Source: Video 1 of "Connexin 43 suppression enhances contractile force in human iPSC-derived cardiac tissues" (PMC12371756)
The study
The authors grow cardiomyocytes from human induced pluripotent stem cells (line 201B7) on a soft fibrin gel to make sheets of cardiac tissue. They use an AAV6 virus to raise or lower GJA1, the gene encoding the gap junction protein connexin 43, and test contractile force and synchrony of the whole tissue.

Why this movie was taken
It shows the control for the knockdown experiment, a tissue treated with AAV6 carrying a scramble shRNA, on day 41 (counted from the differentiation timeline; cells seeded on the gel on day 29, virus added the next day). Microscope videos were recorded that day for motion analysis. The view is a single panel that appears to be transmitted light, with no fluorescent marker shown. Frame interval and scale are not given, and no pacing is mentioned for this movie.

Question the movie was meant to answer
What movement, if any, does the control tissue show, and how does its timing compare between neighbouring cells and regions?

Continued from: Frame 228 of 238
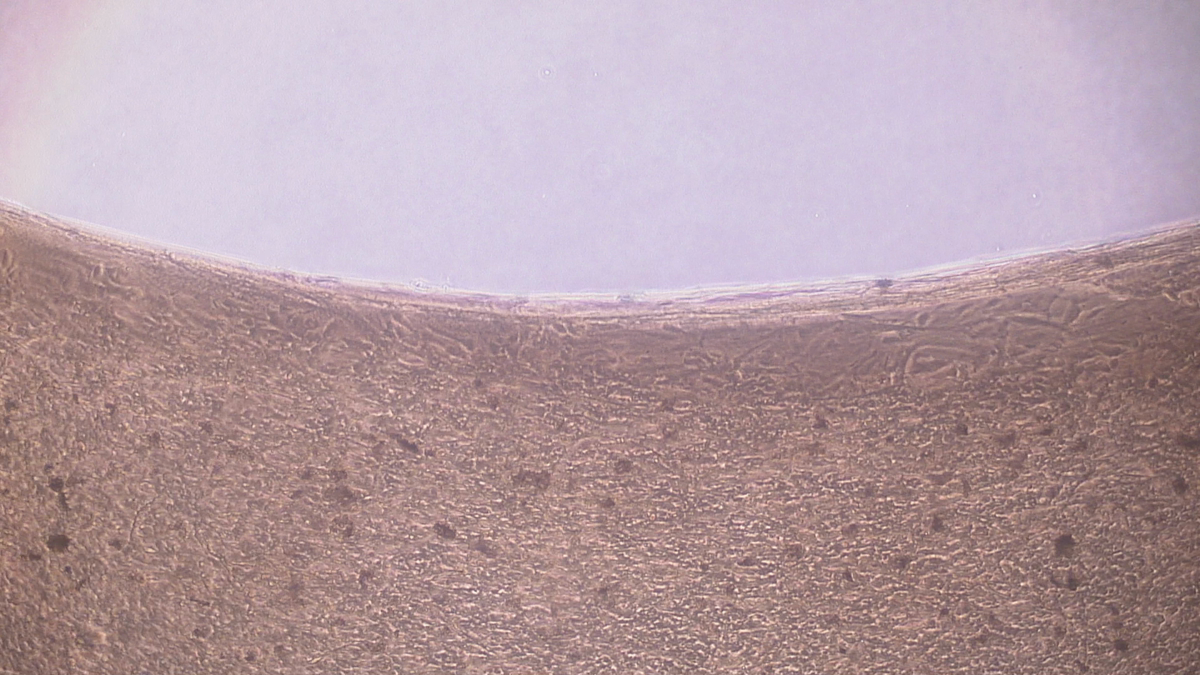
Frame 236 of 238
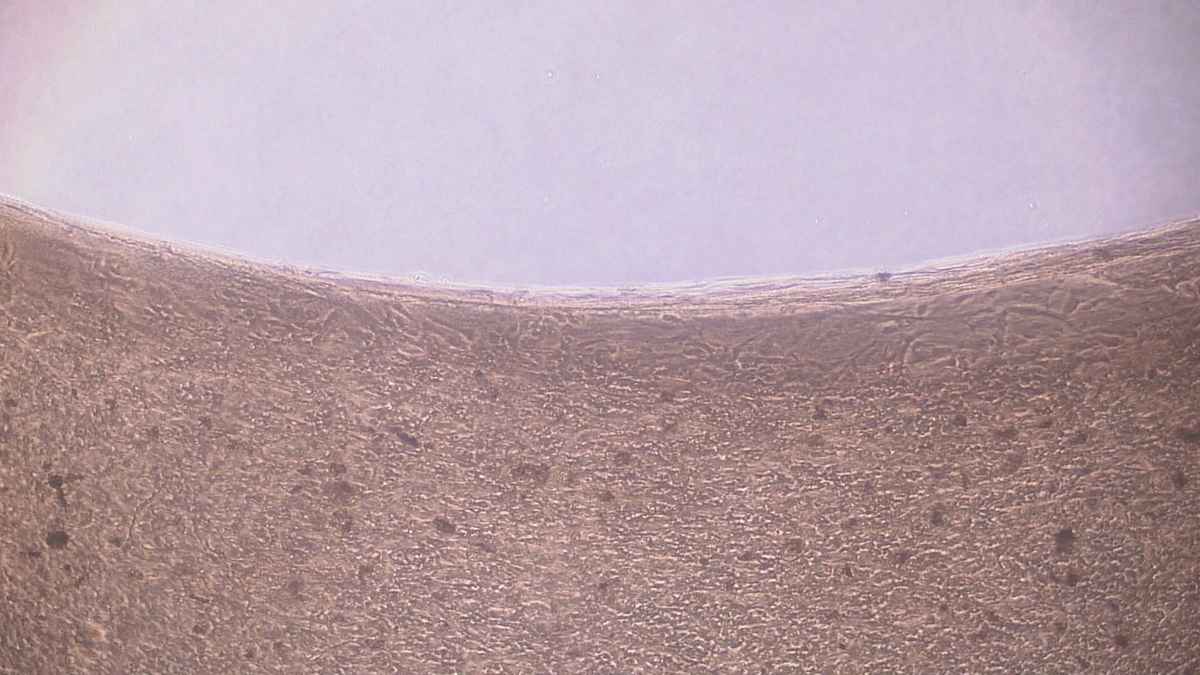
The cardiomyocytes have nearly finished relaxing from the fifth beat. The rim and central clumps recoil most of the remaining way toward the cell-free area by about frames 232 to 233, then creep through frame 236 with only a few percent of the travel left. This is the same slowing tail as in earlier beats, probably the last cross-bridges detaching as calcium falls, with drag in the fibrin gel. Rest is not yet complete, since earlier beats crept slightly further at this stage.

The deep clumps on one side move only about half as far as the central tissue, as in the third beat, while those on the other side return nearly as far. This probably reflects uneven tethering, because both sides slow together.

Over five beats, the control sheet has kept a cycle of about 50 frames, with neighbouring regions contracting and relaxing together within half a frame and the same side always slightly ahead. That fits intact connexin 43 coupling, but motion alone cannot separate fast conduction from mechanical pull.

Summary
The cardiomyocytes form a dense sheet on soft fibrin that shortens and recoils as a unit. In cardiomyocytes generally, an action potential releases calcium, myofibrils shorten, and calcium clearance lets them relax, while connexin 43 gap junctions pass the excitation on. None of these molecules is visible here.

The sheet made five beats, with first visible motion at frames 4, 55, 105, 155 and 206. Timed on the steep rise, every interval is about 50.3 frames, varying by only about 0.1 frame; real time is unknown. In each beat, most inward movement took about four frames (see 107 and 158). Shortening peaked about 7 to 8 frames after onset and turned slowly; half of the travel was recovered about 19 to 20 frames after onset, and recoil was nearly complete by about 30. Quiet rest followed in the first four cycles. By frame 236 the sheet was nearly back at its frame 1 position, so the gel and rim probably act as a spring, with no obvious residual shortening.

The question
The control tissue beats regularly, and its visible regions contract and relax together within half a frame. They are not perfectly simultaneous. One side leads in all five beats, by about a fifth of a frame in the rise and roughly two-fifths in the return, with a smooth gradient across the sheet; frames 4 and 155 catch it directly. This fits activation spreading from that side. In other iPSC-cardiomyocyte monolayers paced at 0.5 to 1 Hz, conduction runs at about 9 to 11 cm/s [PMC7844414], but without a scale or frame interval no speed can be given here. The regions also differ in how far they move, with the central tissue near the rim moving furthest. I saw no missed beats or independent twitching.

The movie answers clearly for timing between regions, but only partly for neighbouring cells. Individual cells are hard to follow, and mechanical pull could mimic electrical coupling or shape the order. Unreported pacing could produce the steady rhythm. Alone, the movie cannot show that connexin 43 causes the synchrony.

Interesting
First, the border moves inward, roughly across the direction in which many cell outlines run. At peak, the tissue behind the rim shortens by about 6 to 7 percent across that direction and by less than 1 percent along it. Visible outlines may not report the force-bearing axis, layers with other orientations may pull, or the ends may be anchored. The movement is clear, the explanation uncertain. Sarcomere staining through the depth, with strain maps, would test it.

Second, the cells just behind the rim look larger and more swirled than the finely textured deeper tissue, and the rim band widens during shortening. This zone may hold stromal-like cells or less contractile cardiomyocytes that are stretched passively. I am moderately sure of the difference, less of cell identity. Troponin T and vimentin staining with calcium imaging would distinguish these.

Third, shortening is fast, but recoil is about three times slower. Slow calcium clearance, long action potentials or gel drag could each contribute. The asymmetry is clear, the cause unknown. Simultaneous voltage, calcium and force recordings on gels of different stiffness, with and without SERCA inhibition, could separate them.

